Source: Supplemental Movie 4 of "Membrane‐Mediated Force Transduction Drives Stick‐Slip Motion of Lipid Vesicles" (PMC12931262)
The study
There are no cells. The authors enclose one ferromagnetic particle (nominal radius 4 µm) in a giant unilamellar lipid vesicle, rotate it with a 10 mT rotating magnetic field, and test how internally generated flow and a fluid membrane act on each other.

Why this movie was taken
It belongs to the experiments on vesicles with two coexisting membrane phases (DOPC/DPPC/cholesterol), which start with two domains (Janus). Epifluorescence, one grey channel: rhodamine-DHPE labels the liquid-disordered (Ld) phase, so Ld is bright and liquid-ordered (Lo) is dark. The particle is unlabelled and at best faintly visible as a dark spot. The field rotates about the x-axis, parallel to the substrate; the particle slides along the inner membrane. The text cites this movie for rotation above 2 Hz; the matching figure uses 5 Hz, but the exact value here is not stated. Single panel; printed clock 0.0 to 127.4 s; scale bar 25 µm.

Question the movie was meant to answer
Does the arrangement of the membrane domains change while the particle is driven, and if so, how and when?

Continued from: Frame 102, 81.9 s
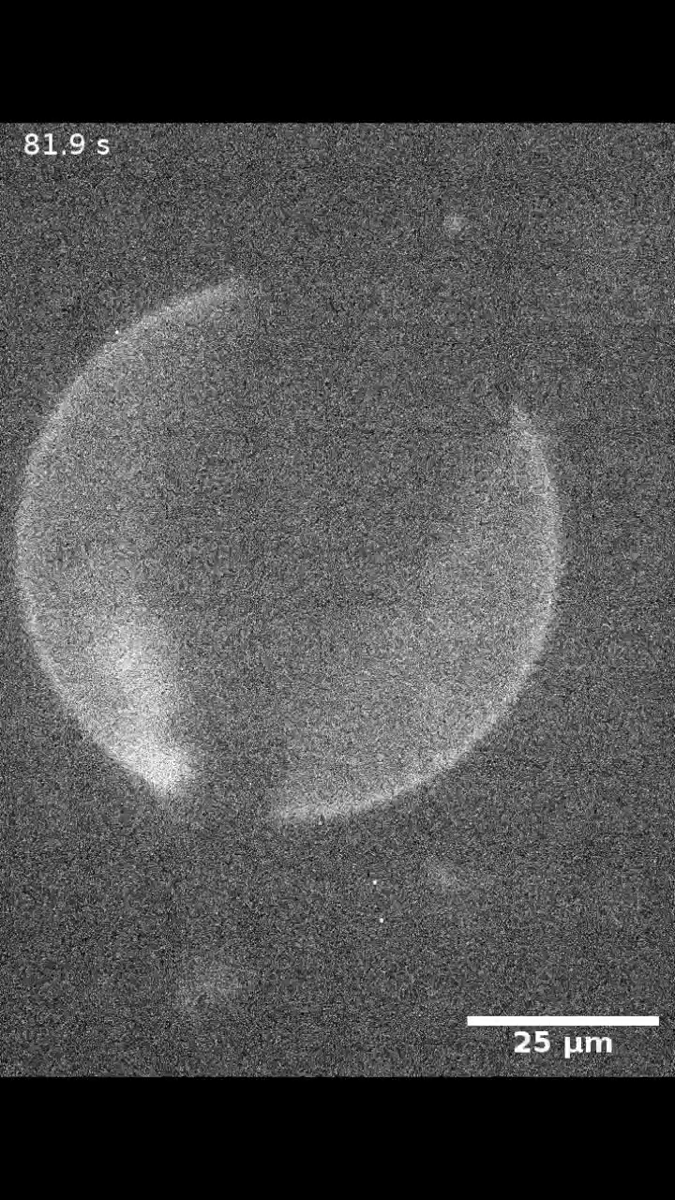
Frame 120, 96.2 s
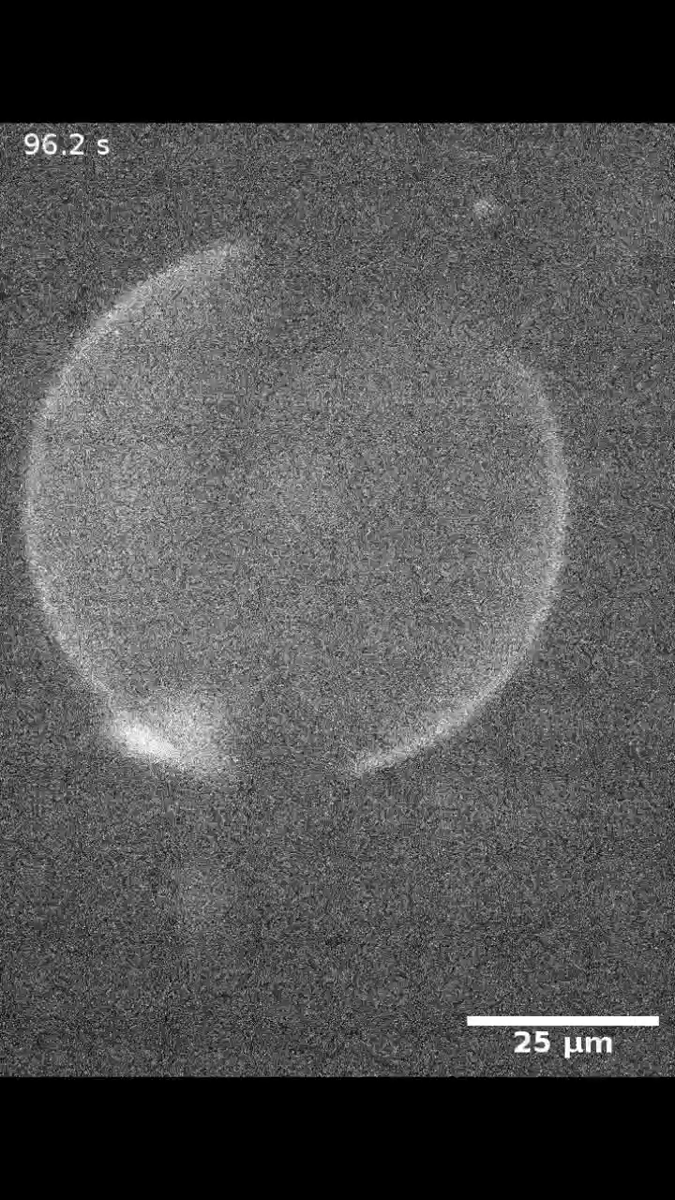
The flow pulses rhythmically: Ld slides down both flanks, slips back and repeats about every 8 s. The top gap flares at 83.2 s and again, to just over 50 µm, at 91.0 s, in step with the earlier flares at 67.6 and 75.4 s, and then shrinks to under 40 µm. The bottom gap is narrowest just after each flare, about 5 µm at 84.5 s and at 91-94 s, and reopens to about 15 µm at 88.4 and 96.2 s. The lipid-rich mass moves in step, advancing about 8 µm between 88.4 and 91.0 s, then compacting and retreating. The vesicle's own climb also comes in bursts of about the same period. So regular a beat suggests that the unseen particle circles the lumen, stirring each part of the membrane as it passes. In a bright-field movie of another driven vesicle from this study (Supplemental Movie 6), the particle circles every 10-11 s and the vesicle advances once per lap. Line tension could contribute to each recoil.

Meanwhile, the right-hand Ld sheet spreads across the face, squeezing Lo into a thin midline stripe that blurs late. By 91.0 s the sheet bulges upward with a rounded front, supporting return flow away from the bottom. Lo stays broad at the top, with no clear fragments. The vesicle climbs about 5 µm, so part of the final retreat is whole-vesicle motion.

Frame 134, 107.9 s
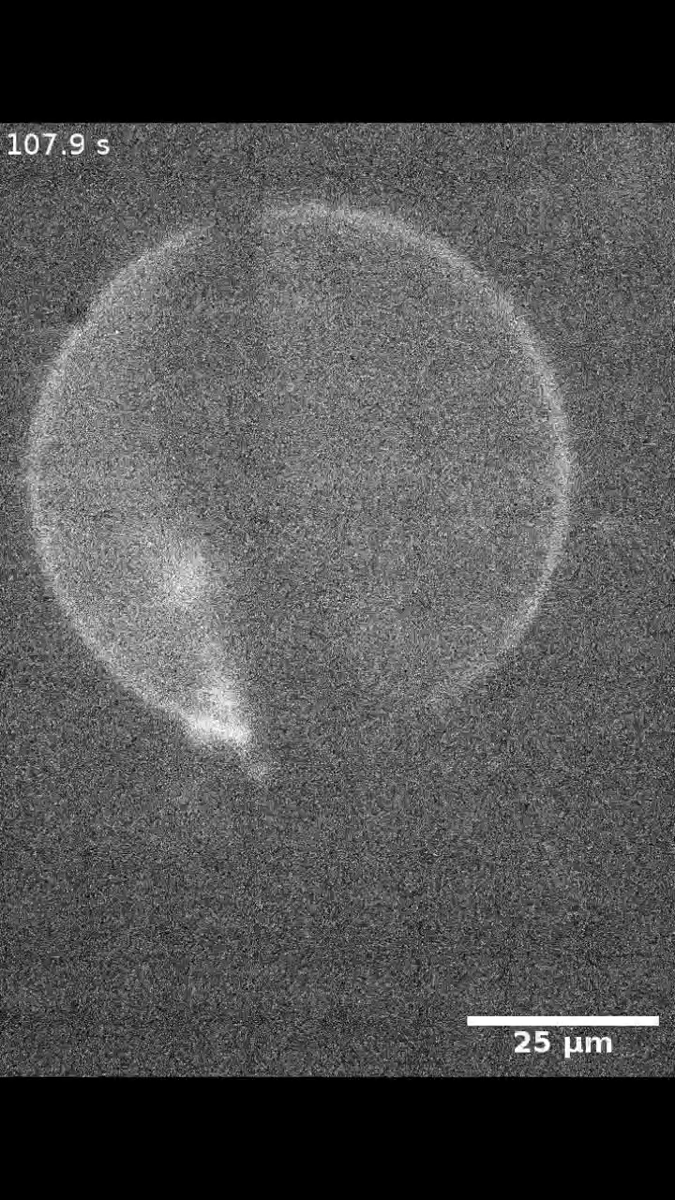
The flow now carries Ld across the Lo-rich top and draws Lo back into a narrow band running from top to bottom. The rounded front of the right-hand Ld sheet reaches the top contour by 100.1 s, and the top gap shrinks from about 40 µm to 8 µm by 107.9 s. It flares briefly at 98.8 and 106.6 s, keeping the beat of about 8 s seen before. The advance of the sheet supports upward return flow across the face.

After 101.4 s the pattern changes at the bottom: Ld withdraws up the lower-right flank and the gap roughly doubles to over 20 µm. The lipid-rich mass, compacted until then, splits by 104-105.3 s into two patches about 12 µm apart. The upper leaves the rim for the face and climbs at roughly 3 µm/s relative to the vesicle, mostly before 106.6 s, while the lower stays near the bottom, so their spacing reaches about 18 µm. Their streaked connection follows the Ld/Lo edge, indicating stretching along the band. A small tail projecting outside the contour supports attached lipid rather than a domain.

The vesicle rises about 4 µm overall, too little to explain these changes. No Lo fragments are resolved, and the particle remains unseen.

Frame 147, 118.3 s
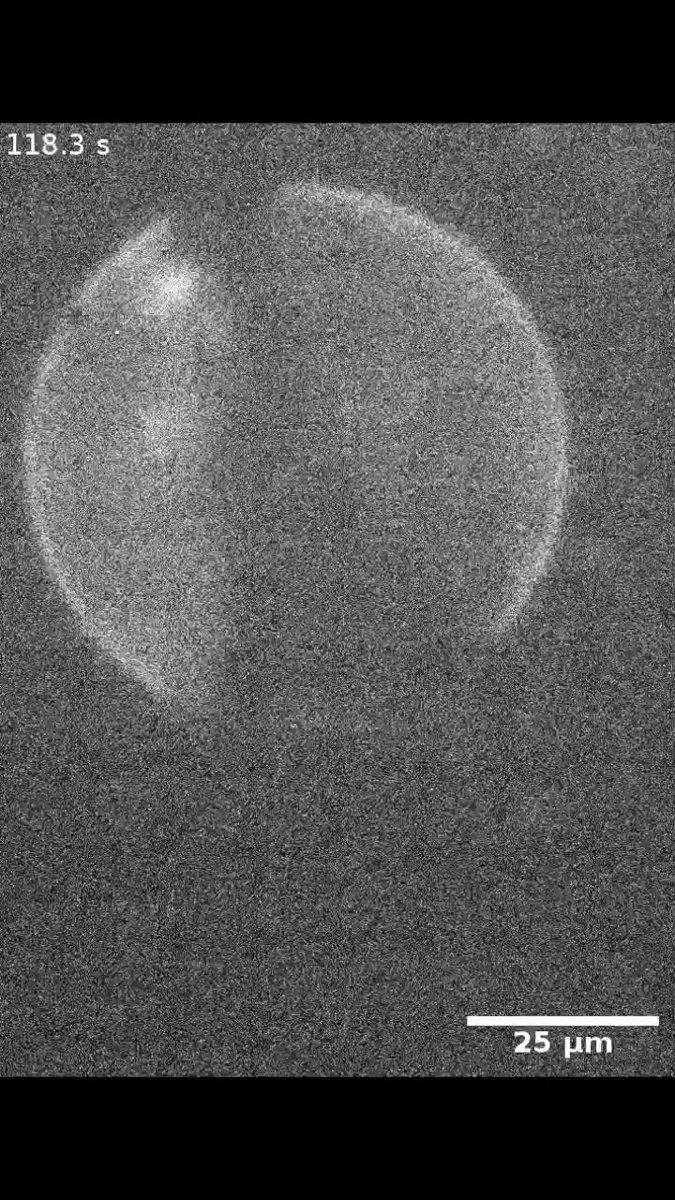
The flow now runs strongly up the left half of the vesicle's face, carrying both lipid-rich patches from near the bottom toward the top. Each travels roughly 35-38 µm, while the vesicle shifts only about 3 µm. They barely move until 109.2 s; the upper peaks at 6-8 µm/s around 110.5-114.4 s, then slows to about 2 µm/s, pausing at 115.7-117.0 s. The two pauses are again about 8 s apart. Patch spacing stays near 16-21 µm. The outward tail disappears as the lower patch leaves the rim, again suggesting attached lipid.

This stream aligns the left Ld/Lo boundary nearly straight along the midline, as expected when shear outpaces line tension. Lo becomes a wedge broadening downward: Ld retreats from the bottom, on the right flank throughout and on the left only at the end, opening that gap from about 24 to 40 µm. The top gap flares to about 20 µm at 114.4 s and settles near 13 µm. A dark nick in the upper-left rim is a stationary mark in the imaging field that the climbing vesicle has reached, so it is not an Lo fragment. The particle remains unseen.

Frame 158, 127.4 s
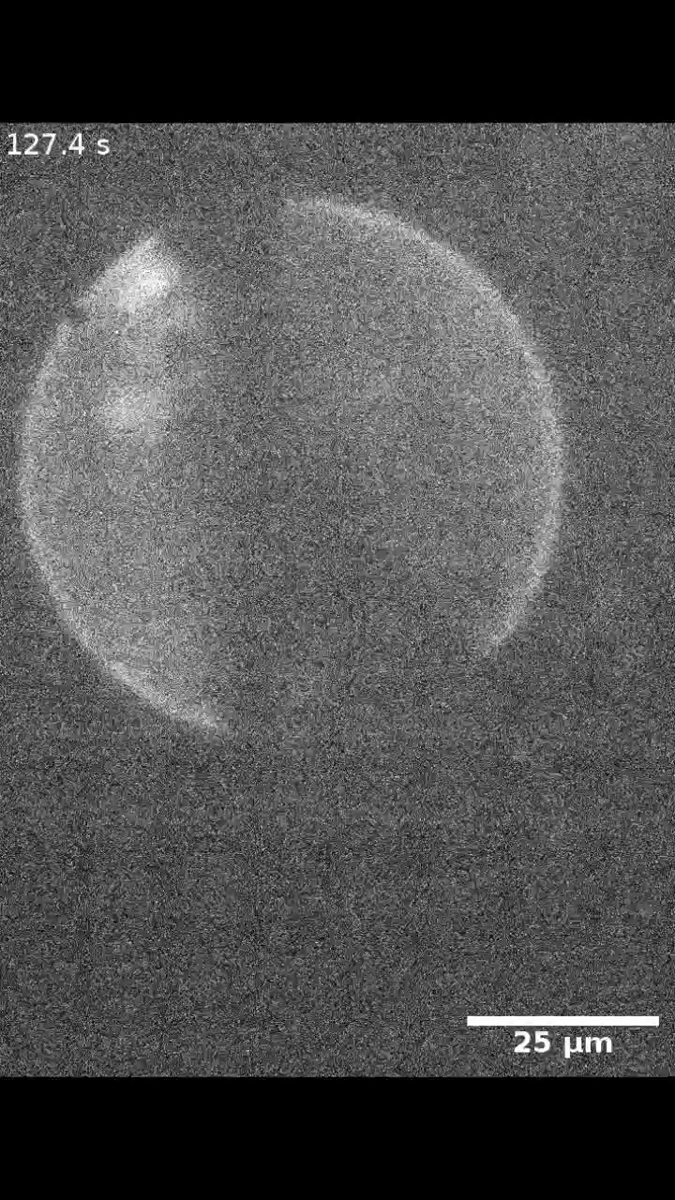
The membrane and the vesicle stop together, and the movie ends with the domains still deformed. In the first 1.3 s the flow is still active: Ld extends about 8 µm along the lower left, undoing its retreat of a moment before and narrowing the bottom gap from about 42 to 35 µm, while the lower lipid-rich patch rises at about 4 µm/s toward the slower upper one. After 119.6 s the Ld ends and the Lo wedge hardly move, the patches creep only about 2 µm toward the left flank, and no further pulse of the 8 s rhythm appears. The vesicle, which had climbed at about 0.35 µm/s, climbs no more and slips back about 1.5 µm.

A stagnation point could halt the patches, but not every visible boundary and the vesicle's climb as well. The drive itself probably ended, most simply by field shut-off, although a particle that jammed or lost contact would look the same; it remains unseen. That both motions end at nearly the same time argues that one internal drive moves the membrane and propels the vesicle. Line tension has not visibly rounded the Lo wedge in nearly 8 s, so either recovery is slow or residual shear opposes it.

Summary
In this cell-free vesicle, liquid Ld and Lo lipids can flow as well as demix. Rhodamine-DHPE marks Ld, while the driven particle, never identified here, presumably drags lumen fluid and membrane.

The layout first looks consistent with two large domains. Vesicle and lipid-rich patches stay put until 2.6 s and are moving by 3.9 s; by 15.6 s Lo interrupts the Ld rim at two places. Lo is then repeatedly drawn out:
- a wedge at 23.4 s
- a top-to-bottom band by 59.8 s, tilted by 72.8 s
- a top-heavy wedge by 81.9 s
- a narrow band again by 107.9 s

The flow is uneven and rhythmic. Ld edges swing back and forth about every 8 s, most clearly from 67.6 to 114.4 s, and the vesicle climbs in bursts of about the same period. A fast stream carries the patches up the face at 109-118 s. Downward motion on the flanks and upward motion on the face suggest recirculation at times. After 119.6 s the domains freeze, leaving Lo wedge-shaped, and the vesicle stops climbing. Shear apparently outpaces line tension while the drive lasts, without proven breakup.

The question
Yes, the arrangement changes, repeatedly and within seconds. Whole domains are carried, stretched and reoriented. Compare the Ld rim at 0.0 s, interrupted only at the lower right, with bottom Ld and an isolated top arc at 33.8 s, a Lo band between two gaps at 59.8 s, displaced gaps at 96.2 s and the wedge at 127.4 s. Unequal motion of edges and patches rules out rigid rotation alone.

The movie answers "whether" clearly. For "when", rearrangement is clear by about 4 s and ends at about 120 s, together with the vesicle's travel. "How" is answered only partly: the 8 s beat fits a particle circling inside the vesicle, but particle position, field timing and frequency are not shown, there is no separate undriven control, and the far side is hidden. Lasting fragmentation is neither shown nor excluded.

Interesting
1. The vesicle climbs about 40 µm, over half its diameter, at about 0.35 µm/s until about 117 s, then slips back about 1.5 µm once the domains freeze. Stopping together favours propulsion by the internal drive over drift. In another driven vesicle of the study (Supplemental Movie 6), a stationary background mark shows that such travel is real. Motion is certain, an internal cause likely. Test: reverse the field and track fixed substrate marks and undriven vesicles.

2. Ld edges, tracers and vesicle speed share a beat of about 8 s. In Supplemental Movie 6 the particle circles every 10-11 s and the vesicle steps once per lap, so the beat here is probably the particle's lap time. The rhythm is clear, its cause inferred; whether Lo slows the particle is unknown. Test: image a labelled particle alongside both phases, and compare lap times in single-phase vesicles.

3. The Lo wedge does not visibly round up during the final 8 s. Relaxation may be slow, line tension low, or residual shear still present. The arrest is clear, its cause unknown. Test: switch the field off at a logged time, follow the vesicle for minutes, and measure line tension from boundary fluctuations.

